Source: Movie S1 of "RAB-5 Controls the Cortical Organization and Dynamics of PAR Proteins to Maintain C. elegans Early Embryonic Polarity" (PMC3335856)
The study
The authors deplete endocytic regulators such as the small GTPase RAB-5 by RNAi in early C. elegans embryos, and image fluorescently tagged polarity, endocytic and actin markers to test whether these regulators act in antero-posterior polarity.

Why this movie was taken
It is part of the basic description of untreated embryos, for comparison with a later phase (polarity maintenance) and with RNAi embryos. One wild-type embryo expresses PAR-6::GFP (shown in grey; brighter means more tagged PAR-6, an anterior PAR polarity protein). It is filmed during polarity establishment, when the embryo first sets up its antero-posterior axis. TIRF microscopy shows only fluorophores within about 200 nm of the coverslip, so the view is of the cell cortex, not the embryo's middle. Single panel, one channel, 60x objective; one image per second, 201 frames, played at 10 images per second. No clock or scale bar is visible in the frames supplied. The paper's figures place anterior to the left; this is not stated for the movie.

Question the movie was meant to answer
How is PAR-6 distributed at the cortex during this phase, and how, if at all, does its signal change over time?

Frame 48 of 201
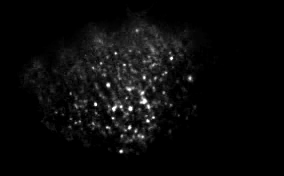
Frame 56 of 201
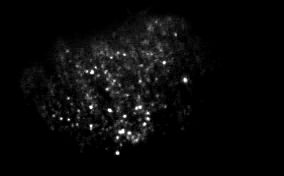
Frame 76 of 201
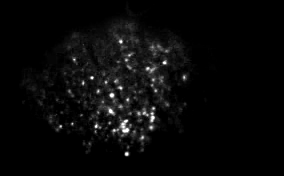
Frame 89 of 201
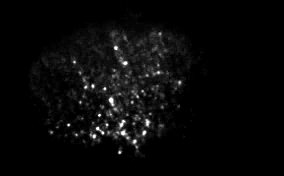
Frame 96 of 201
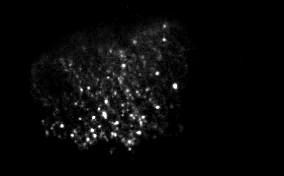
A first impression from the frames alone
The trailing edge advances like a ratchet while foci inside the domain oscillate with little net drift. The marginal flank focus can be followed, with brief dim stretches, through most sampled frames. It swings forward and back: most anterior near frames 54, 105, 154 and 190, most posterior near 78, 126 and 172. After about frame 55 its net displacement is close to zero. The compact mid-cortex body swings with it from frame 113. The outermost patch moves at the same times, but its backtracks are small and after about frame 80 it mostly advances or pauses. The cortex therefore recoils inside the PAR-6 domain while its rear barely recoils. One inference is that low tension behind the patch cannot pull it back, so each pulse leaves a lasting shortening. The background does not distinguish a ratcheting rear from pulses that simply repeat.

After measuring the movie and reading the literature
Swaying cortex with steady rear drift, ratchet unsupported
In one filmed one-cell worm embryo, the protein-rich front cortex sways back and forth about every 44 seconds while its rear also drifts steadily forward; drift plus sway accounts for the rear's lack of backsliding, so a one-way ratchet is not needed, although a weak one late in the movie cannot be ruled out.

During polarity establishment the PAR-6 domain of the worm zygote retreats to the anterior. The first reader saw bright foci inside it swing back and forth while its rear patch only advanced, and proposed a ratchet. What can be tested here is motion. Myosin and tension were not imaged, and there is one wild-type embryo with four backward phases, so cause and generality are untested.

The movements are real. Both foci are single objects, and the flank focus turns close to the stated frames, covering 39.8 px forward and 36.4 px back after frame 55. In 4 of 4 backward phases the interior moves 2.4-7.8 px backward while the patch moves between 0.6 px backward and 3.4 px forward. A static shell-like mark rules out stage drift, not sway of the embryo inside its shell.

The contrast is graded. The ratio of backward to forward travel rises from 0.09 at the patch to 0.35, 0.80 and 1.14 further forward, as net drift falls. The flank focus is one of the less drifting ones.

Steady drift plus shared sway gives such a gradient by itself. A ratchet predicts that the rear follows advance but not recoil. Over frames 50-197 the patch follows advance with gain 0.55 and recoil with gain 0.93. The difference, +0.38, lies outside simulated full and half ratchets and inside symmetric motion, and holds with four interior references. Among other rear foci, 9 of 18 show weaker recoil and 9 of 18 stronger.

Some results lean the other way. After frame 80 the gains are 0.70 and 0.48; a full ratchet is excluded but a half ratchet is not, and a recoil-free model fits nearly as well. In the rab-5(RNAi) embryo 3 of 3 rear bins show weaker recoil, though the simulations there separate nothing. After the first cycle the domain shortens faster in 3 of 3 backward phases than in any forward one; this follows from the rear swaying less in both directions, but why it sways less is unknown.

The gradient recurs in that rab-5 embryo and is absent in the one wild-type maintenance embryo analysed.

The source paper's Figs 2, 3 and 5 report mean myosin speed, PAR-6 residence times and cortical gaps, not this motion. The nearest paper opened reports oscillating cortical flow speed in the same cell, near 30 s; position-dependent flow is also published. What remains new is a description of PAR-6 reversals in one embryo. Pulsed contractility on compressive flow is the likely, inferred reading.

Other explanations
1. Full ratchet (rear does not recoil): about 3% in this embryo. For: zero net backward travel over the 4 backward phases; after frame 80 R2 0.78. Against: recoil gain 0.93 (frames 50-197), a 4 px recoil at 66-79, and the simulated full ratchet misses the observed value in both windows tested. Not excluded in S4.
2. Partial ratchet after frame 80: about 15%. For: gains 0.70 and 0.48, S4 rear bins 3 of 3 lean this way. Against: -0.21 lies inside the symmetric range, falls to -0.03 with another reference, and 9 of 18 rear foci show the opposite sign.
3. Whole-embryo sway inside the shell as a contributor to the shared motion: about 25%, compatible with the additive account. The static mark excludes stage drift only. There is no posterior landmark.
4. Tracking or identity error: under 3%; both foci continuous.
5. Low tension behind the patch as the cause: untested here. A paper opened in a check reports, citing ablations, that the posterior matches anterior tension along this axis, which speaks against the premise.

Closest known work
Nearest opened: PMC5354522 (passages). In the zygote posterior, myosin intensity change and cortical flow speed oscillate with about 30 s period; periodicity was detectable in 13 of 25 embryos, and a RhoA pacemaker is proposed. Same: pulsatile flow in the same cell. Differs: flow speed in myosin images, not long-axis reversals of PAR-6 foci; here about 44 s.
PMC10238861 (passages): PAR proteins are carried by the cortex; a fitted flow profile varies with position. Same: drift gradient. Differs: profile steady in time.
PMC13630317 (passages): model of zygotic polarisation; states periodic contractility bursts are not yet included.
PMC7848089 (passage): review of flow-based symmetry breaking.
PMC7403717 (abstract opening only): ratcheted pulses in fly tissue, a different system.
Seven searches run; Munro 2004 and Mayer 2010 not opened. Left as new: only the description, in one embryo, of domain-wide reversals with graded net drift.

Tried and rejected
Haze boundary as an independent rear marker: ratio 0.43-0.47, i.e. more backtracking than the patch, correlation 0.37-0.58; depends on threshold and noise, so not used, but it does not support a non-recoiling domain edge. Rigid motion plus constant (gain 1): R2 0.64. Bootstrap intervals on gain difference: all include zero, too wide alone, hence simulated controls. Single-focus gains: too scattered to rank foci, used only as a sign count. S4 asymmetry: undecided. Conversion to um: S3's bar spans 79 px but S3 is differently cropped, so S1 stays in px.

